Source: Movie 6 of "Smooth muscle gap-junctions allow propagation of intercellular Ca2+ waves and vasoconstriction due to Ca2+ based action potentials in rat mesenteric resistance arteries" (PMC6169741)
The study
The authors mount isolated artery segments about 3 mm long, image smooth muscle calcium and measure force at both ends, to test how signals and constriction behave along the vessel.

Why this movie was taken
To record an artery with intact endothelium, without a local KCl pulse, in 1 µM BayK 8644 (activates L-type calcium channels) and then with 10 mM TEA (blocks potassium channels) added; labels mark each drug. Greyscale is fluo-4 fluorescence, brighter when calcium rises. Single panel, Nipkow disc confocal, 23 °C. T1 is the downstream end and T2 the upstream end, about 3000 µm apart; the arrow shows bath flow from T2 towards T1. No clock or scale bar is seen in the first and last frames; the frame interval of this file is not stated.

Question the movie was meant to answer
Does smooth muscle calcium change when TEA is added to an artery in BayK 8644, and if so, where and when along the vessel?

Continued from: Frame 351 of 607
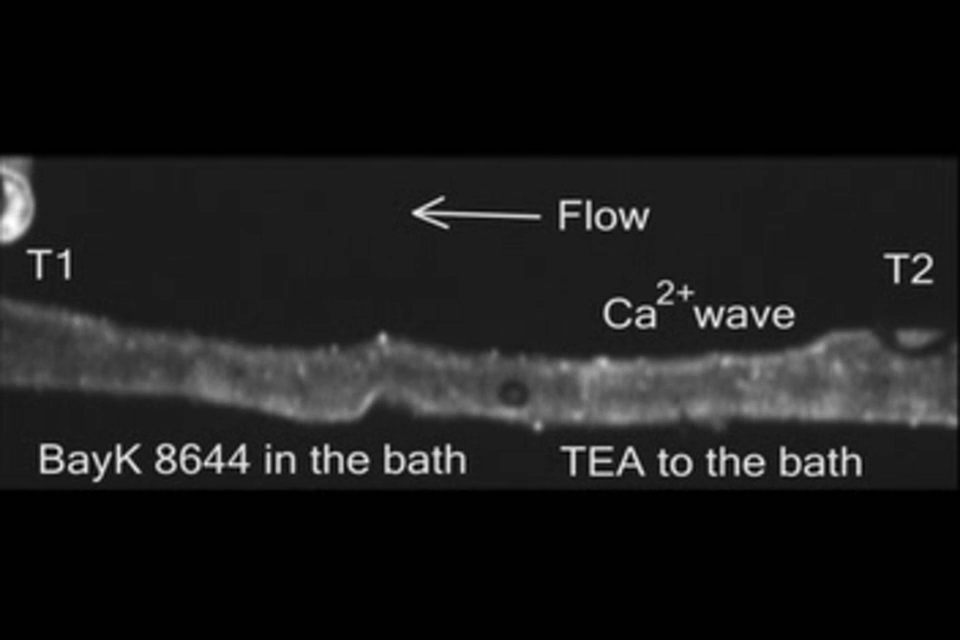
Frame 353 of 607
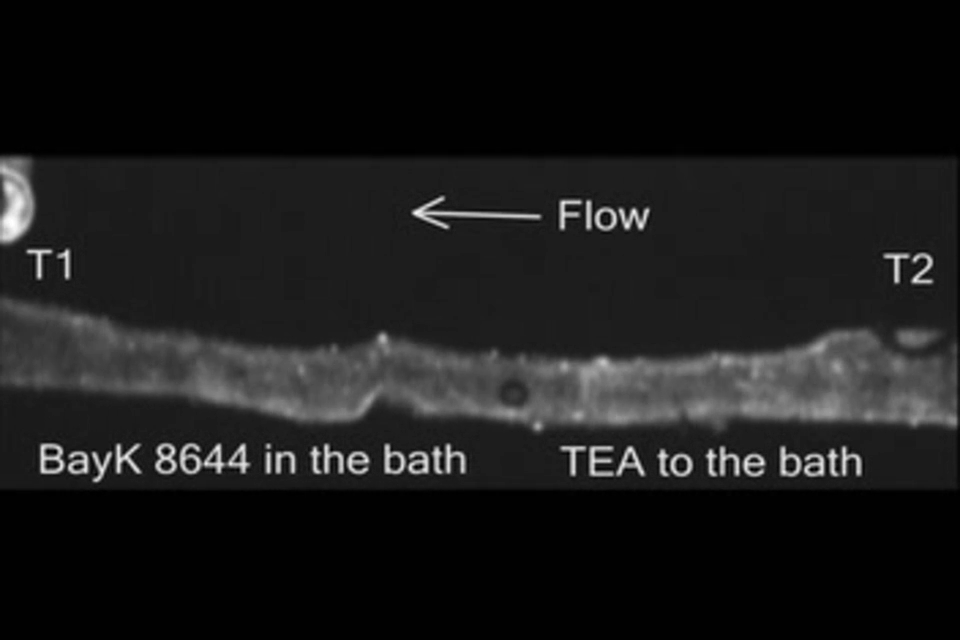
The smooth muscle did not visibly change over these two frames: fluo-4 along the wall, the vessel's width and the fold match the previous frame, and no new rise starts beside T2. The authors' wave label disappears, which marks their judgement that the second event is over, not a step in calcium.

The label was also withdrawn roughly 125 frames after the first onset, at a similar stage of low calcium and partial relaxation, so the two events resemble each other in duration as well as in route. That fits a stereotyped, self-ending spike, its length probably set by L-type inactivation, the potassium current that TEA leaves unblocked, and calcium pumping. TEA and BayK 8644 are presumably still present, so the muscle is either still refractory or waiting for the next depolarisation near T2; two still frames cannot separate these.

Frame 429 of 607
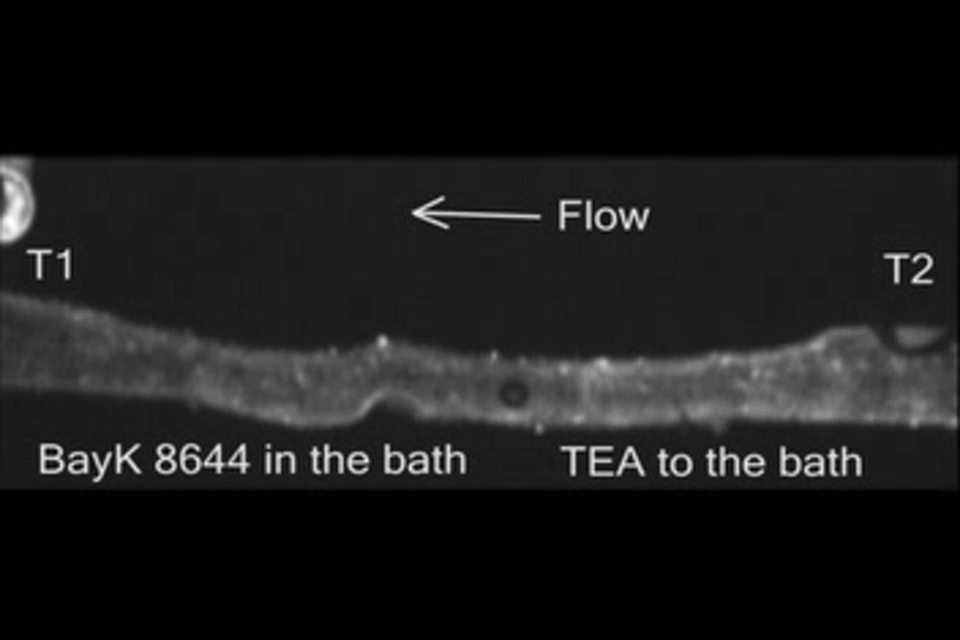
The smooth muscle has spent this interval completing its relaxation, without firing again. The T1 segment widens by a little under a tenth and the wall beside the fold moves outward, rounding the notch, as crossbridges probably keep detaching under myosin phosphatase. Fluo-4 dims only slightly, mainly toward T1, so most of the calcium had already been cleared and mechanical recovery trails it, as contraction trailed the rise.

No front leaves T2, although about 200 frames have passed since the second onset, slightly beyond the roughly 190 separating the first two. The third wave expected from a strict rhythm is therefore late, though a delay this small could be ordinary variation. TEA and BayK 8644 are presumably still present, so the artery is probably excitable again or nearly so, waiting for cells near T2 to depolarise to threshold; a longer refractory period or a fading pacemaker-like site could also explain the silence.

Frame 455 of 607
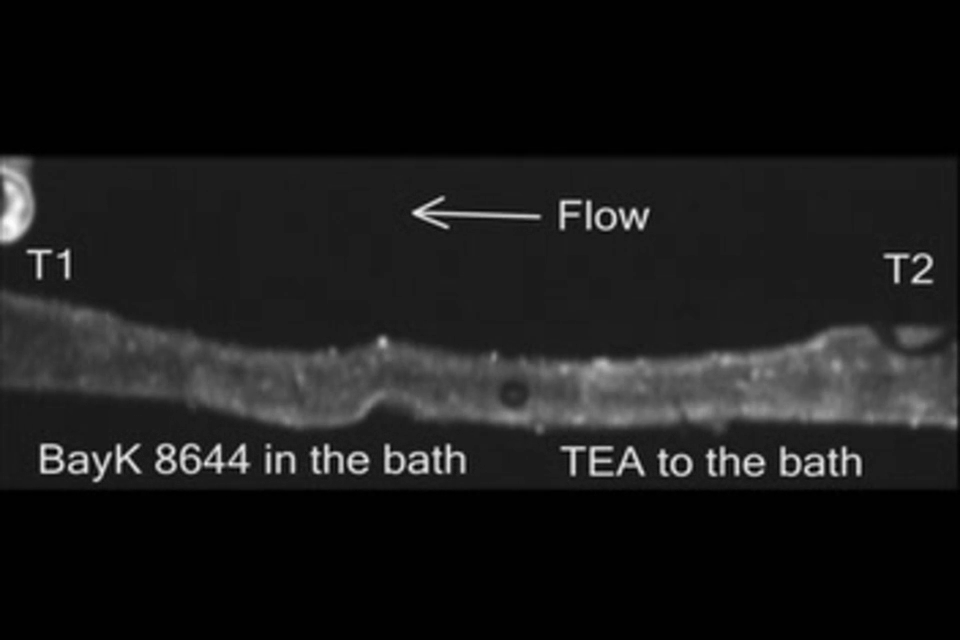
The smooth muscle stays relaxed over this interval, but the cells beside T2 are no longer quite quiet. Fluo-4 along most of the wall, the width of the T1 segment and the rounded fold all hold nearly steady, so calcium clearance and crossbridge detachment have probably levelled off. Beside T2 fluo-4 creeps up by about 5% over roughly the last 10 to 15 frames, grading to nothing by mid-vessel. No front leaves these cells yet.

The same local creep preceded both earlier waves, so the cells there are probably depolarising slowly below the threshold for regenerative L-type opening, with TEA and BayK 8644 presumably still present. About 225 frames have now passed since the second onset, against roughly 190 between the first two, so a strictly regular pacemaker near T2 looks less likely; an irregular one remains possible. The otherwise quiet wall also shows that the two drugs together do not hold calcium high continuously; they seem to make the muscle able to spike, with the timing set by something local.

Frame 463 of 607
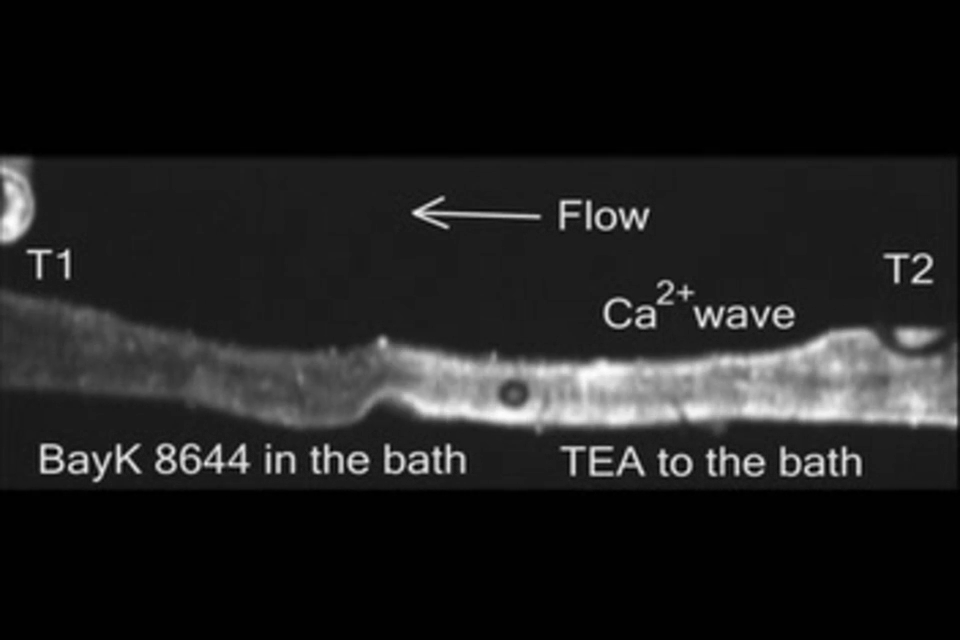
The smooth muscle has fired a third regenerative calcium wave, again starting beside T2. Fluo-4 rises there first, then across the full wall as one sharp front that has reached the fold, while the muscle from the fold to T1 stays at rest. The slow creep beside T2 in the last note was therefore the foot of this spike, as before the first two: a gradual local rise, then an abrupt regenerative upstroke.

Onset comes about 225 frames after the second, against roughly 190 before, so cells near T2 act as a repeating but not strictly regular trigger, perhaps drifting slowly to the threshold for L-type opening. Three starts at one end, each with its own foot, strengthen the case for a local pacemaker-like site.

Taking the mount spacing as scale, the front covers about 230-270 µm per frame from T2 to the fold without slowing, much as in the earlier waves. Transverse bands again mark circumferential cells, and the wall has not narrowed yet.

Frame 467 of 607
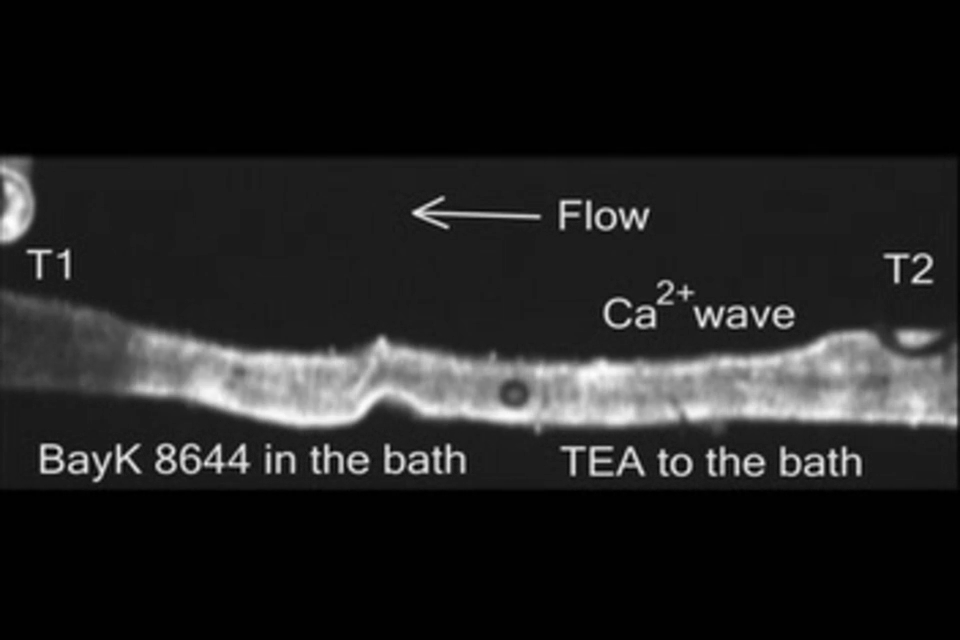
The smooth muscle beyond the fold has been recruited into the third wave, leaving only about the last 450 µm before T1 at resting calcium, taking the mount spacing as scale. The front crosses the fold without a pause, and fluo-4 rises in the muscle lining the fold itself. It averages about 220 µm per frame over this stretch, only slightly less than upstream, with uneven steps that may come from uneven frame timing. The fold is therefore not a barrier, in keeping with the second wave.

Near-constant speed over most of the vessel is what re-firing by each cell predicts, since a passively spreading signal would weaken with distance. Gap-junction current probably brings each next ring of cells to threshold, and their L-type channels then supply the rise. Calcium stays high back to T2, and the wall has not yet narrowed.

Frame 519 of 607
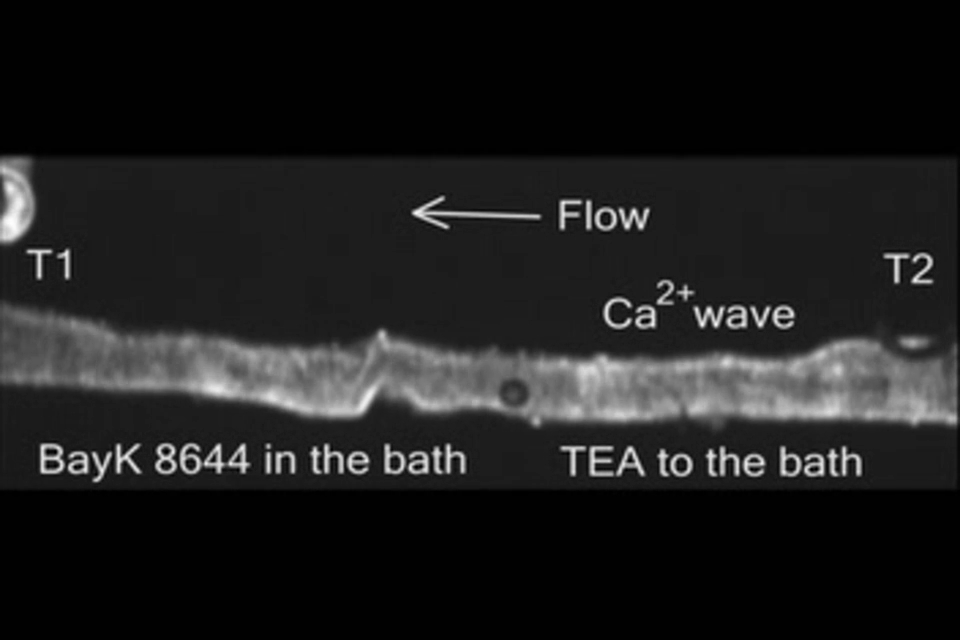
The smooth muscle has completed the third wave and is contracting while its calcium declines, the same order as after the first two. The last resting cells beside T1 join within about four frames, with the front again slowing over the final stretch to about 120 µm per frame, so conduction reaches the whole visible artery. The wall pulls in mostly over the next 10-25 frames: the T1 segment ends roughly a fifth narrower and the fold sharpens, much as before, so the contractile response shows no obvious rundown.

Fluo-4 falls smoothly throughout, without a recovery front, while the wall stays narrowed, probably because phosphorylated myosin keeps cycling as L-type inactivation, residual potassium current and pumping lower calcium. The middle of the vessel also fired strongly, yet narrows by only about a twentieth, while the wall just upstream of the fold and beside T2 narrows by a tenth or more. Stretch between the mounts may limit shortening unevenly, so visible narrowing is not a direct measure of force. The T1 cells remain brighter than before the wave, so recovery is still incomplete.

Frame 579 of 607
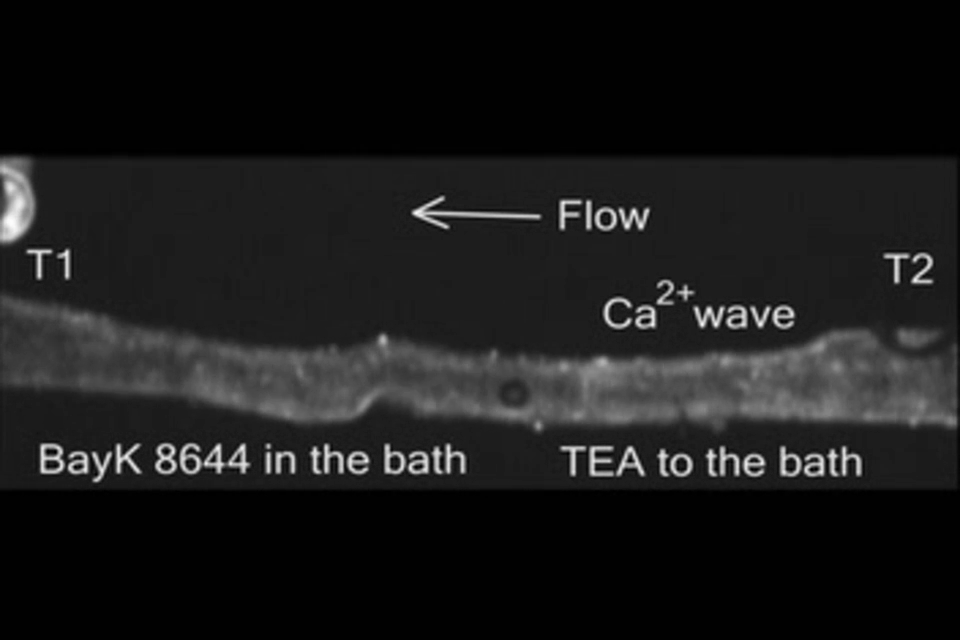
The smooth muscle is recovering from the third wave in the same order as before: calcium falls first and the wall relaxes later. Fluo-4 dims along the whole artery, with no recovery front. The fold stays sharp through about the first half of this interval, then loosens and rounds as the T1 segment widens by roughly a fifth. Calcium therefore seems to drop some way before crossbridges let go, probably because myosin phosphatase needs time to undo phosphorylation, more so at 23 °C. About two thirds of the way through, the whole wall dims abruptly within a few frames; the fixed tip at T1 dims with it, so this step is probably a shift in focus rather than calcium removal.

About 125 frames after onset, all three events have reached low calcium with partial relaxation, although the pauses between them differed. Spike duration thus looks more constant than spike timing, as expected if L-type inactivation, residual potassium current and pumping end each spike while cells near T2 set when the next begins. No new rise has started there.

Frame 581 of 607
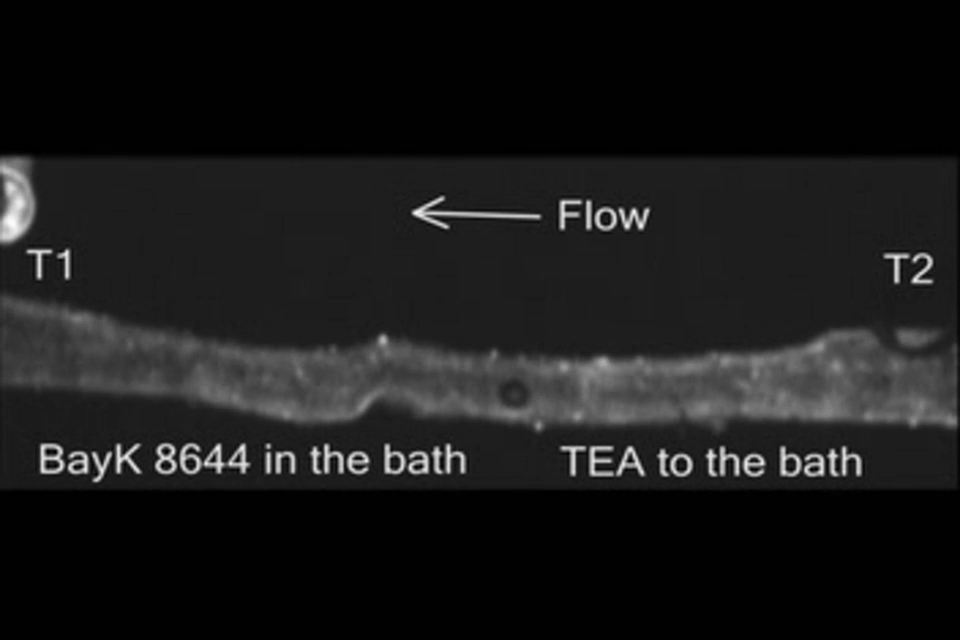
The smooth muscle did not visibly change over these two frames: fluo-4 along the wall, the width of the T1 segment and the rounding fold match the previous frame, and no new rise starts beside T2. The authors' wave label disappears without any step in calcium, so the muscle is still in the slow tail of recovery, where pumps clear the remaining calcium and crossbridges probably keep detaching.

The label has now been withdrawn roughly 125 frames after onset all three times. I earlier used this as support for a constant spike duration, but it could simply be a fixed caption length; the similar decline and relaxation of the wall are the better evidence. The earlier pauses, about 190 and 225 frames from onset to onset, would place a fourth wave beyond the end of this movie, so continued silence near T2 would not show that the trigger site has stopped.

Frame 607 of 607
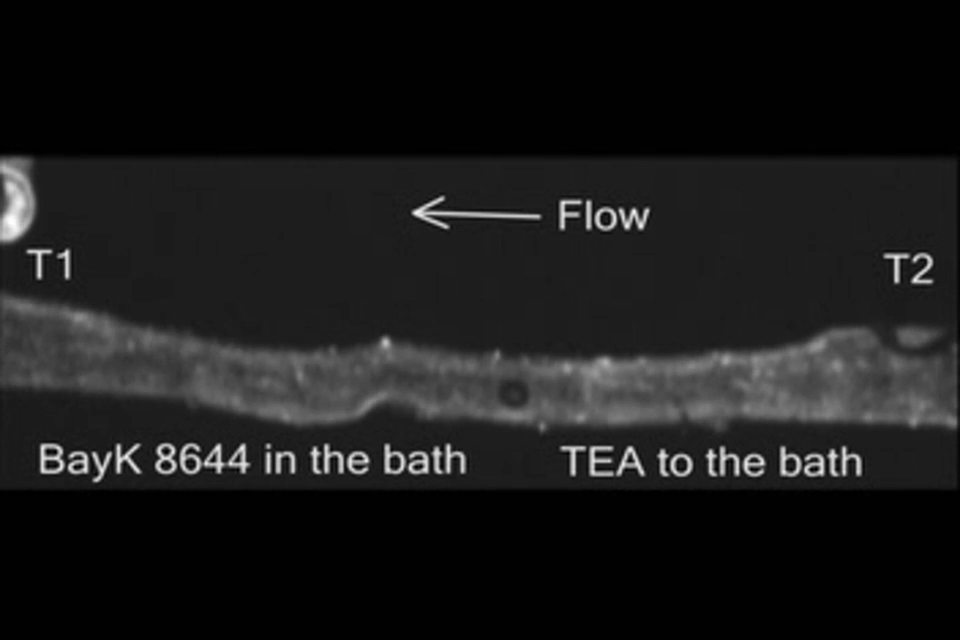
The smooth muscle ends the movie still relaxing, without firing again, but its T1 end behaves differently from the earlier recoveries. Fluo-4 there climbs slowly by 10-15% while the rest of the wall stays level, ending above the resting level seen before each wave. The wall around the fold loosens slightly and slides a few micrometres toward T2, which it did not do before. The brightening could be a slow calcium rise at T1 or tissue moving into focus; no front follows, and the T1 wall does not narrow. No rise leaves T2 either, but only about 150 frames have passed since the third onset, less than either earlier pause, so this silence says nothing about rundown.

Overall, the artery fired no wave in BayK 8644 during the short stretch shown, then three full-length waves after TEA, each from T2 to T1 and each preceded by a slow local rise at T2. This fits potassium current normally holding BayK-primed L-type channels below the threshold for conducted spikes. Gap-junction conduction and a T2 trigger site remain inferences here: voltage was not recorded, and every wave ran with the flow.

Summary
Smooth muscle cells wrap this artery, and their calcium follows membrane voltage. BayK 8644 favours L-type channel opening, while potassium current holds the membrane negative. The muscle fires no wave in BayK 8644 alone (about 32 frames). After TEA, it fires three calcium waves, with onsets near frames 38, 230 and 456. Each is preceded by a slow local rise of about 5% beside T2, then crosses the full width of the wall and recruits the T1 end within roughly 15 frames. TEA probably removes enough potassium current for L-type channels to fire regeneratively, with gap junctions passing depolarisation from cell to cell. Contraction follows the calcium rise: the T1 segment narrows by about a fifth and the fold sharpens (frames 111, 299, 519). Calcium then falls smoothly, probably through channel inactivation, residual potassium current and pumping. The wall relaxes later (frames 161, 351, 579), as myosin phosphatase probably overtakes the kinase. An abrupt dimming near frame 560 is probably a focus shift. The movie ends in relaxation, without a fourth wave, while the T1 end brightens slowly for an unclear reason. Times are in frames because the interval is not stated.

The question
Yes: after TEA, smooth muscle calcium rises in repeated waves that begin beside T2 and travel the whole visible artery to T1. Frames 39, 49 and 51 show the first, 229-245 the second, and 455-471 the third; the wall returns to low calcium between them. The movie answers where and when clearly, in frames. It only partly shows that TEA is the cause: the BayK-only period is far shorter than the quiet pauses between waves, the slow rise at T2 began slightly before the TEA label, and one artery is shown without washout. It does not show voltage, the channels involved or the endothelium's role. Other recordings of the study help: in a denuded artery in both drugs waves ran from T1 to T2, against the flow, so flow need not set the direction and endothelium is not essential; in another, the gap-junction blocker 18β-GA was accompanied by scattered local events instead of full-width waves.

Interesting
First, all three waves start beside T2, with onset pauses of about 190 and 225 frames, and each grows out of a slow local creep over 10-20 frames. That looks like a pacemaker-like site drifting to threshold, natural or caused by mount injury, stretch or flow. I am confident of the origin and the creep, not the cause. Reversing the flow, remounting the segment the other way round and recording voltage at both ends would separate these.

Second, the fronts keep a nearly steady pace, about 220-250 µm per frame to the fold and 180-220 beyond it, taking the mount spacing as scale; the fold does not stop them. In the second and third waves the last few hundred micrometres before T1 are slower, about 120-130. Weaker coupling or the vessel's end there could explain this. I am sure of the steady pace, less of the final slowing, since frame timing may be uneven. Timestamped imaging and KCl pulses at T1 to launch reverse waves would test it.

Third, calcium falls without a recovery front, sooner near T1 than in most of the T2 half although T1 fires last, and narrowing outlasts much of the fall. Slow myosin dephosphorylation could explain the lag. I am fairly sure of the lag, less of its mechanism, because focus shifts add dimming. Ratiometric calcium imaging with simultaneous force, at 23 and 37 °C with phosphatase inhibition, would test it.

